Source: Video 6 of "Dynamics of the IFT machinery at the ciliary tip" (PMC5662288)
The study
The authors image intraflagellar transport (IFT) in flagella of the green alga Chlamydomonas reinhardtii. Protein trains travel between flagellar base and tip; so many crowd the tip that single ones cannot be followed by ordinary imaging. In their PhotoGate method, a focused laser first bleaches the outer part of a flagellum, is switched off to let a chosen fluorescent particle in, then is pulsed near the base (0.2 s every 1 s) to bleach later arrivals.

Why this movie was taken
To follow one particle of kinesin-II, the motor for base-to-tip transport. The strain is fla3::KAP-GFP, with GFP on KAP, a non-motor subunit of kinesin-II; no drug treatment is mentioned. Single panel, greyscale GFP signal under total internal reflection illumination, live cell on glass. A red line marks the gate position; cyan and magenta arrowheads are author-added particle markers. Recorded at 10 frames per second, played in real time; no clock. Window 26.6 × 16.6 µm, scale bar 3 µm. Many file frames are duplicates (about 125 of 374 distinct).

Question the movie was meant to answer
How does a single kinesin-II particle behave within the flagellum once it is past the gate, including at the tip?

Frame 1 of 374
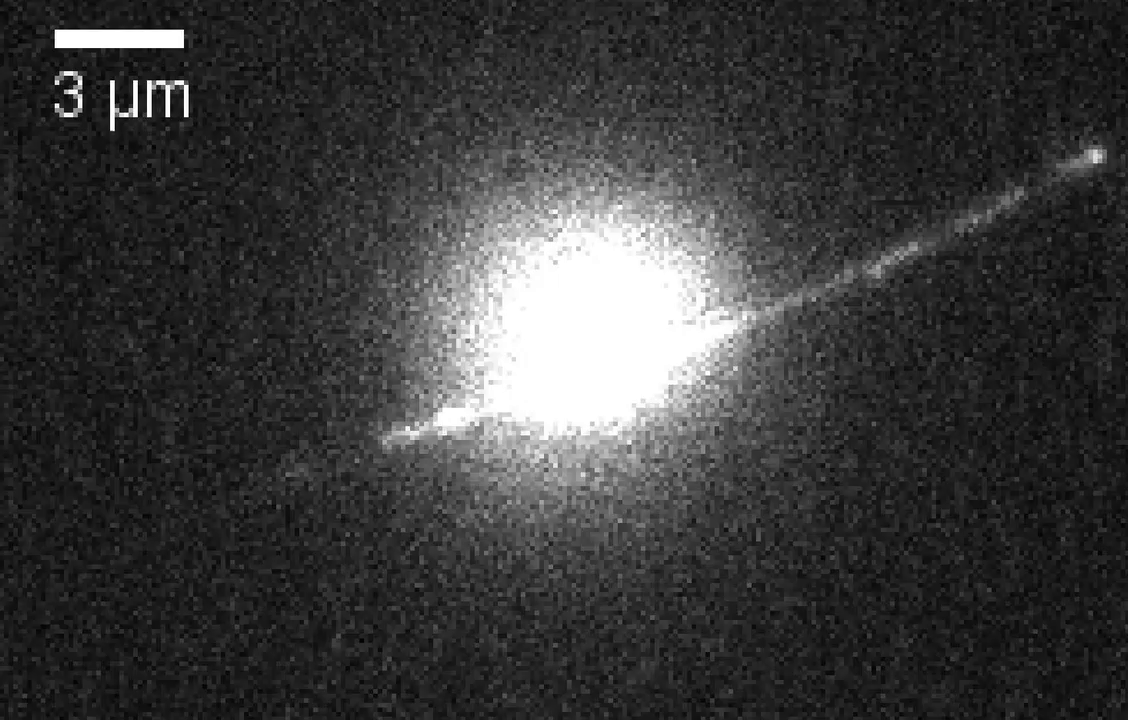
This is a living Chlamydomonas cell with its two flagella spread in opposite directions on the glass. In each flagellum, kinesin-II walks along the axonemal microtubules toward the tip, hauling IFT trains loaded with building material and with dynein-1b, the motor that drives trains back. Kinesin-II is a heterotrimer of two motor subunits and KAP; because KAP carries the GFP, the signal reports kinesin-II rather than the whole train. The experiment will ask what one kinesin-II particle does beyond the gate: how it travels, how long it stays at the tip, and whether it returns by riding a train or by diffusing.

At present, the two flagella are in different states. The saturated centre is the cell body, probably combining a basal pool of KAP-GFP with chlorophyll autofluorescence. The intact flagellum carries KAP-GFP along its whole visible length, about 10 µm, with uneven patches consistent with trains and a bright spot where kinesin-II gathers at the tip. The opposite flagellum is bright for only about 2–3 µm beyond the cell-body glare, then stops abruptly. Its outer part has probably been photobleached already, so most kinesin-II there would be dark rather than absent. One weak KAP-GFP patch lies about 2 µm beyond the bright segment, so a little fluorescent kinesin-II is already in that stretch or survived the bleach.

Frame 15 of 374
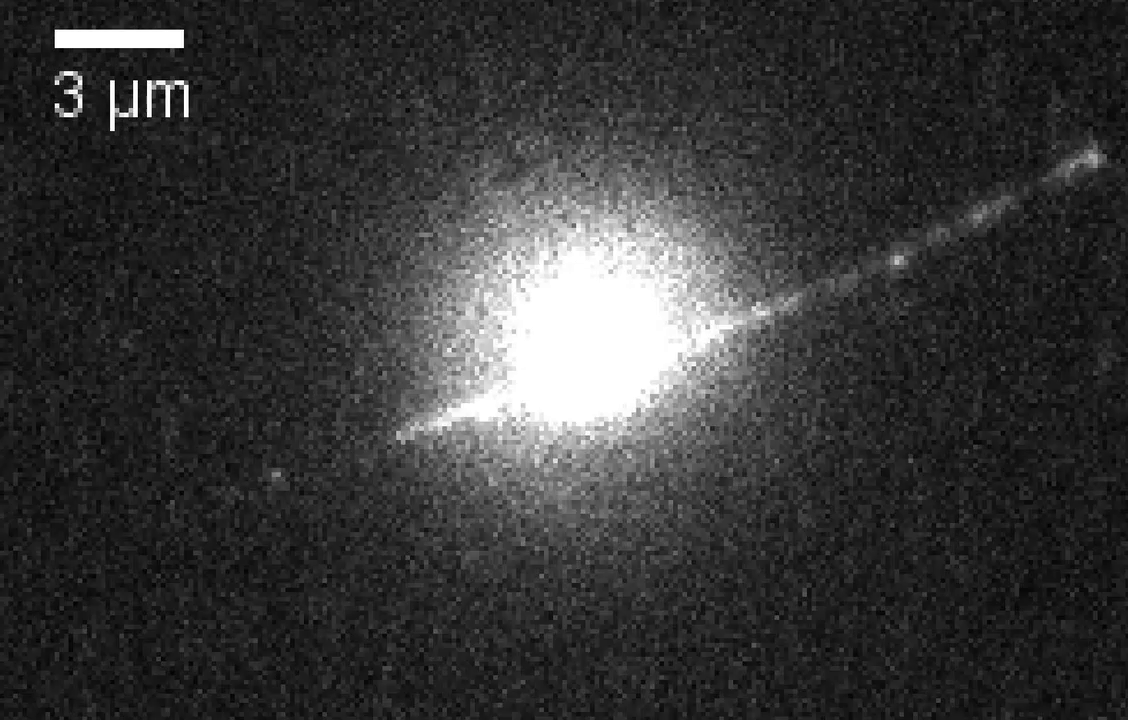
A small amount of fluorescent kinesin-II keeps moving irregularly in the outer part of the bleached flagellum. About 2–3 µm beyond the bright proximal segment, its KAP-GFP signal appears as a smear, then a spot, then a smear again. It drops out briefly and returns as a compact dot, shifting back and forth within roughly 1 µm. Steady walking should carry kinesin-II one way, so this looks more like detached motors diffusing, but different dim particles, or one leaving the thin illuminated layer, could give the same pattern.

In the intact flagellum, by contrast, one bright KAP-GFP spot advances toward the tip by about 0.5 µm in the last 0.3 s, as expected for kinesin-II on an anterograde train. Its rate, about 1.5 µm/s, is below the roughly 2.1 µm/s measured for *Chlamydomonas* trains elsewhere (PMC7652414).

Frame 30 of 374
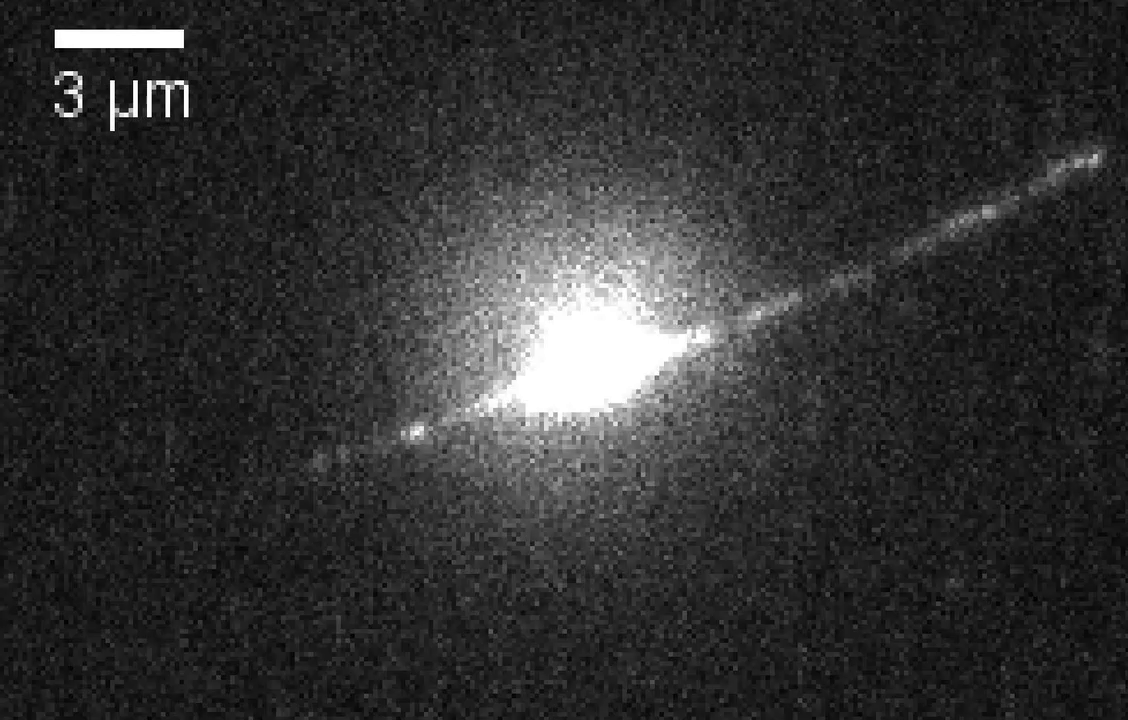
Kinesin-II remains a mix of trains and faint, irregularly moving particles, with no particle yet on a clear run to the tip of the bleached flagellum. Over about half a second, dim KAP-GFP signal beyond the bright proximal segment shifts outward, then back toward the base by roughly 1 µm between successive images, ending as two weak patches about 2 µm past the segment. These jumps are too fast and irregular for walking, so diffusing motors or several different dim particles remain the best explanations.

Near the segment's outer end, one brighter particle holds nearly still for about 0.1–0.2 s with weaker signal just ahead of it; a motor walking at 2 µm/s would have covered 0.2–0.4 µm. It may be a paused train. The cell-body glare shrinks sharply, probably from reduced excitation or chlorophyll emission rather than loss of kinesin-II, which makes this particle easier to see.

In the intact flagellum, the advancing KAP-GFP spot continues tipward for another 0.3 s at about 1 µm/s before it can no longer be separated from its neighbours, so it still fits an anterograde train moving slowly.

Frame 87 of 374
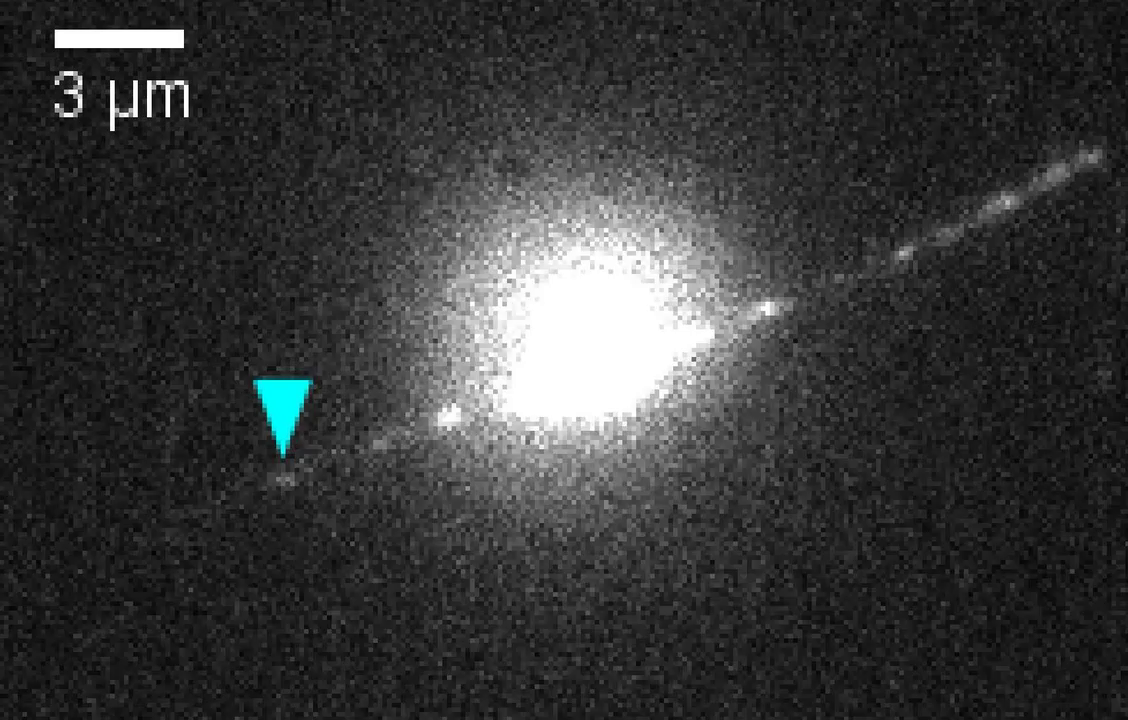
Kinesin-II now makes a clear directed run through the bleached flagellum. The particle marked by the authors separates from the outer end of the bright segment and can be followed without a break for about 1.6 s as it moves about 2.1 µm toward the tip with no sustained reversal. Its average speed is about 1.3 µm/s, below the usual 2 µm/s but in the range of motor-driven transport. Detached motors diffusing would be expected to reverse on this time scale, so the motors are probably engaged with the axoneme, most likely on an anterograde train. The particle is bright at first and then dims by about half, which fits GFP bleaching or a change of depth in the thin illuminated layer. It probably is not the particle I suggested was paused, because a spot still lies near that place after the marked one has moved ahead.

Behind it, another bright KAP-GFP particle gains only about 0.4 µm in 0.7 s close to the cell body, so a pause or slow entry is possible, while a dimmer one between the two moves outward at about 1 µm/s. The marked particle has not clearly reached the tip, and no gate line is shown. In the intact flagellum, kinesin-II still fills the length as before.

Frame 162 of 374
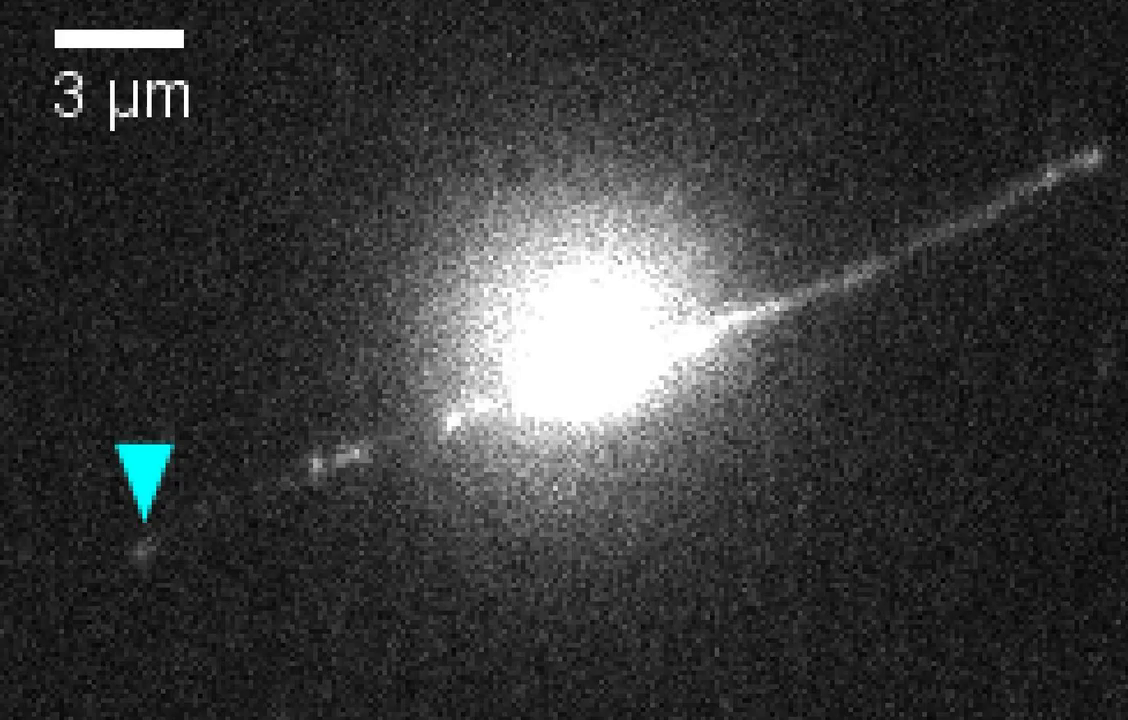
The marked kinesin-II particle keeps travelling toward the tip of the bleached flagellum, covering about 3.8 µm in 2.5 s. Its average of 1.5 µm/s is close to the earlier run, and its position shows no sustained reversal over the final second. A diffusing motor would be unlikely to hold one direction so long, which strengthens the case for an anterograde train. The motor is now about 8 µm beyond the cell-body glare, approaching the 9–10 µm visible length of the other flagellum, so it is probably nearing the tip, though nothing yet shows that it has arrived or unloaded.

The marked particle is not the only fluorescent kinesin-II there. A fainter KAP-GFP spot ahead of it nears the end of the flagellum at about 3.4–3.6 s, and at about 4–4.2 s a faint spot just ahead of the marked particle merges with it. The marked group may therefore have picked up a few earlier motors.

Behind it, the leading bright particle advances to about 4 µm short of the marked motor, then dims and holds nearly still for about 0.6 s while a second closes on it. No gate pulse has been visible yet, so a paused train fits; elsewhere *Chlamydomonas* trains occasionally pause on adhesion to the glass (PMC3679542).

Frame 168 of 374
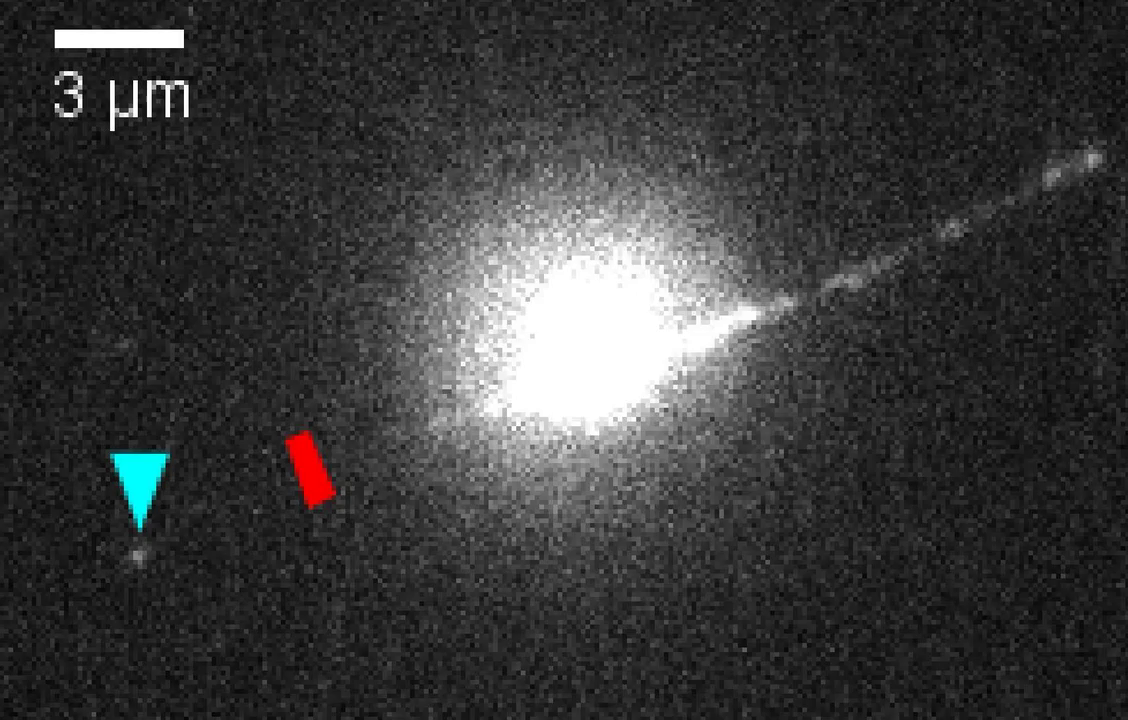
The first visible gate pulse now isolates the marked kinesin-II by removing fluorescence from motors following it. A brief laser flash floods the image, with the gate line about midway along the visible flagellum, where the leading follower had stalled. Immediately afterward, the second KAP-GFP particle is gone and the bright one nearer the cell body has almost vanished; the drawn line covers the leader's position, but nothing emerges beyond it. Losing these signals within about 0.2 s fits photobleaching, which darkens GFP but should leave the kinesin-II in place and probably still moving. The wide loss suggests that the beam or its flanks reach well toward the base.

The marked kinesin-II, about 4.5 µm beyond the gate, keeps its fluorescence. It shifts only about 0.2 µm outward, too little to distinguish slowing near the tip from position error. KAP-GFP spots in the intact flagellum also survive, so bleaching is largely local.

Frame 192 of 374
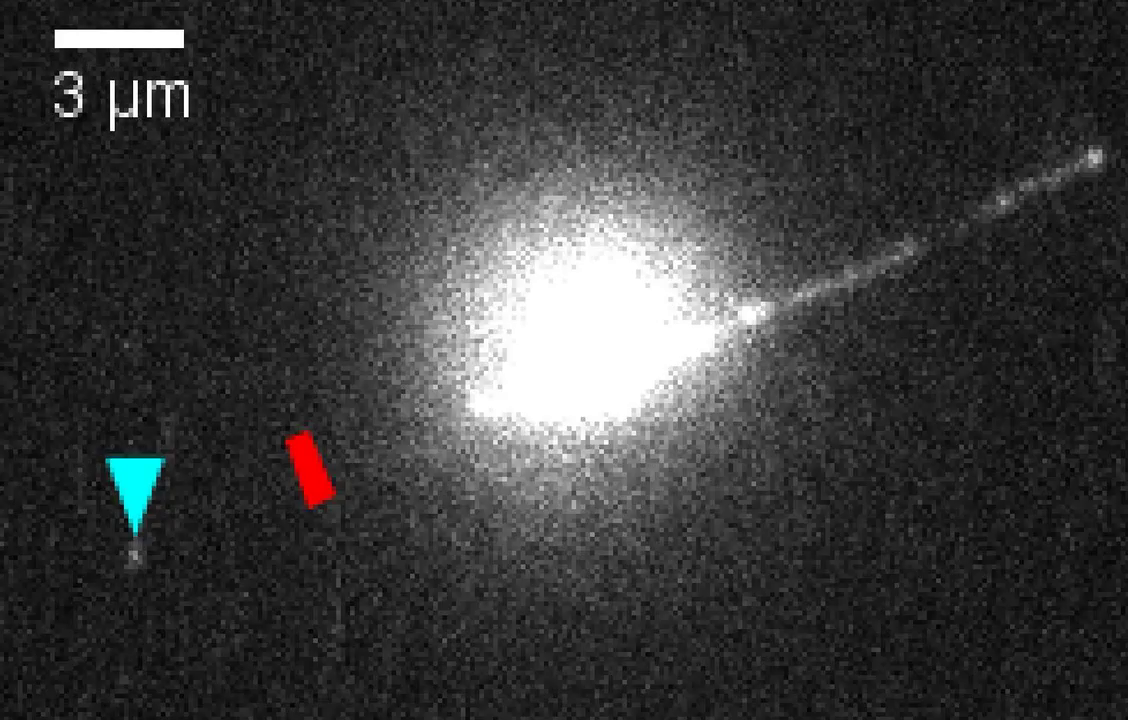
The marked kinesin-II has stopped, most likely because it has reached the flagellar tip. Over 0.8 s its KAP-GFP spot stays within about 0.2 µm, whereas at its earlier 1.5 µm/s it would have gone another 1.2 µm. The tiny shift I could not interpret in the last note was therefore probably already part of this arrest. The stopping point lies about as far from the cell body as the bright tip of the intact flagellum, so arrival fits better than a mid-flagellum pause, though the unlit axoneme end cannot be seen. A freely diffusing motor would wander more, so kinesin-II is probably still held at the tip, on its train or on the axoneme. The spot flickers but returns, so unloading cannot be judged.

Toward the base, the bleached flagellum brightens again at the edge of the cell-body glare within about 0.3 s, probably as unbleached KAP-GFP enters from the basal pool. No fluorescent particle is seen crossing the gate.

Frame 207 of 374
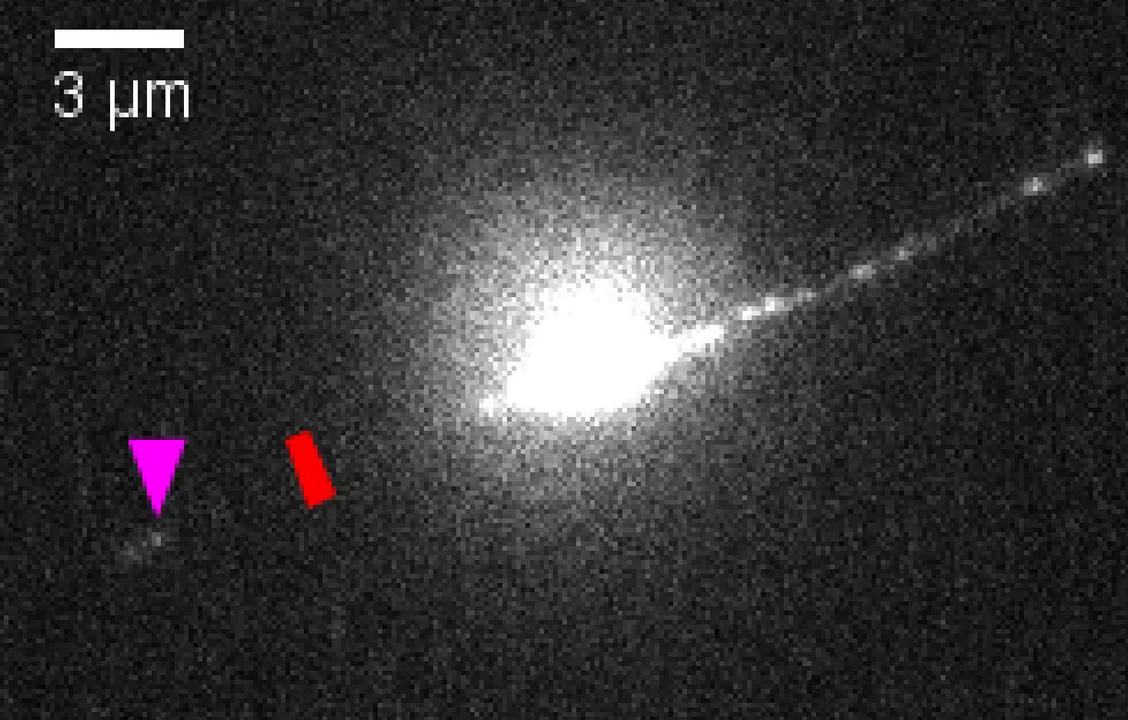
The kinesin-II cluster at the tip is coming apart, as expected if some motors let go of their train or the axoneme after about 1 s of arrest. Its single KAP-GFP spot broadens, then resolves into two dim spots roughly 0.7 µm apart: one stays at the tip, while the other, which the authors now mark, lies about 0.6 µm back toward the base. No fluorescent particle is seen crossing the gate, so the arrested group has probably divided and contained several kinesin-II motors. Some of them may have come from the faint particles that preceded the marked one toward the tip, so the two spots need not both derive from the same arriving train.

Most of the shift comes within about 0.1–0.2 s and then slows sharply. This uneven motion suggests diffusion, the return route reported for *Chlamydomonas* kinesin-II in other work (PMC7652414), but the path is still too short to exclude a ride on a dynein-driven train.

A second gate pulse, about 1 s after the first, dims the flagellar base only briefly. KAP-GFP reappears there within 0.4 s, consistent with continued supply from the cell body.

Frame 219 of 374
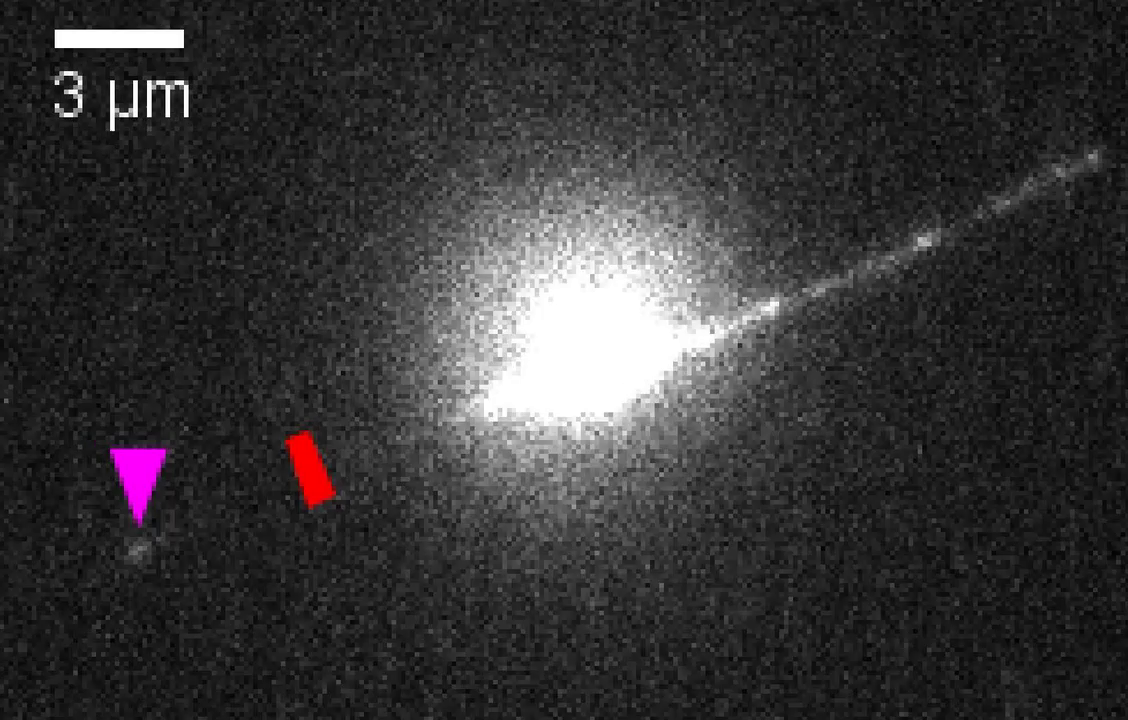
The marked kinesin-II is wandering near the flagellar tip, the behaviour expected of motors that have let go of their tracks. Over about 0.4 s, its KAP-GFP signal shifts about 0.3 µm toward the tip, 0.4 µm back toward the base, then about 0.5 µm tipward again, ending almost where the particle first stopped. A dynein-driven train, typically moving at about 3 µm/s in *Chlamydomonas*, would have carried it more than 1 µm toward the base, so a retrograde ride is now less likely. Diffusion fits better, with the closed end of the flagellum probably limiting travel outward.

KAP-GFP smears into a short streak, resolves into a dot, nearly vanishes and returns. Movement during each exposure, or in and out of the thin illuminated layer, could explain this. Because the second, tip-side spot is no longer distinct, the two groups may have overlapped or exchanged places, so the reversals cannot be assigned to one motor with certainty.

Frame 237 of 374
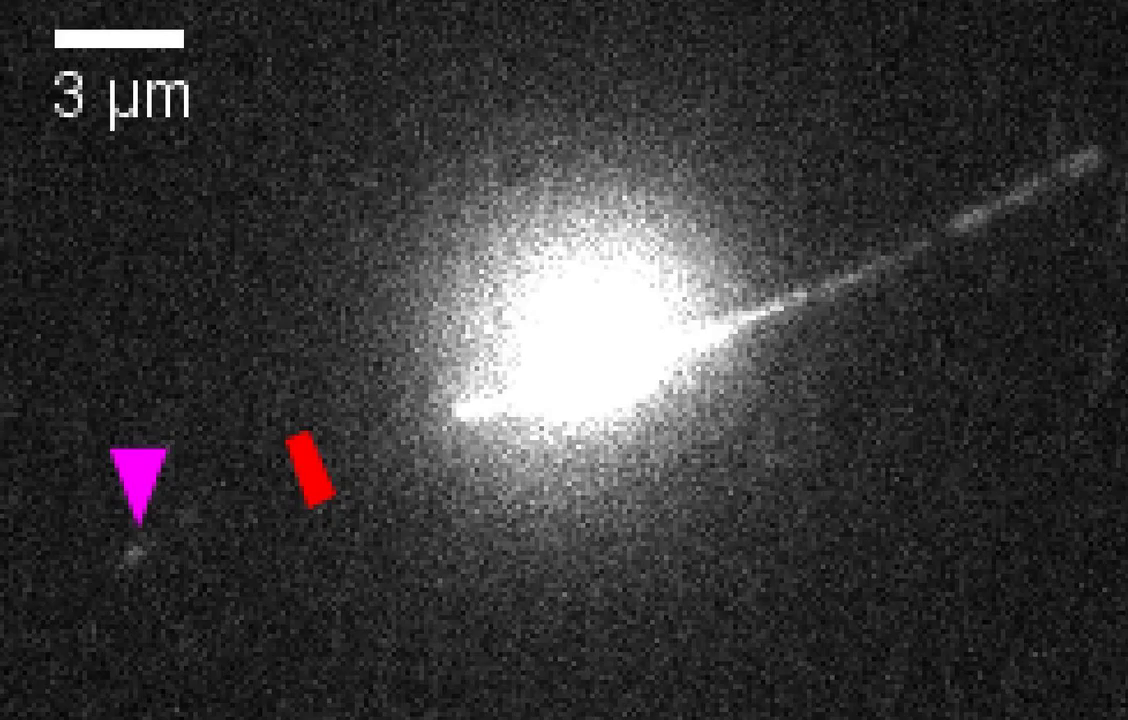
Some kinesin-II is still held near the flagellar tip, so the motors are not all released together. For about 0.6 s, the marked KAP-GFP spot stays within roughly 0.4 µm, ending almost where it began. Detached kinesin-II, reported to diffuse at about 2 µm²/s (PMC7652414), would typically wander 1 µm or more in that time, even with the tip blocking one direction. My description of this particle as wandering free was probably too strong; brief release and rebinding, or overlapping groups, fit better.

A very faint second patch lies about 1.7 µm back toward the base just before the gate pulse, and one appears about 1.5 µm back in the last two images. These could be a few motors diffusing away, but they are only slightly above background and cannot be linked across the pulse.

The spot survives a third gate pulse, so the tip motors remain traceable. KAP-GFP stays concentrated at the base of the same flagellum afterward, suggesting continued supply from the cell body, yet no bright particle crosses the gate.

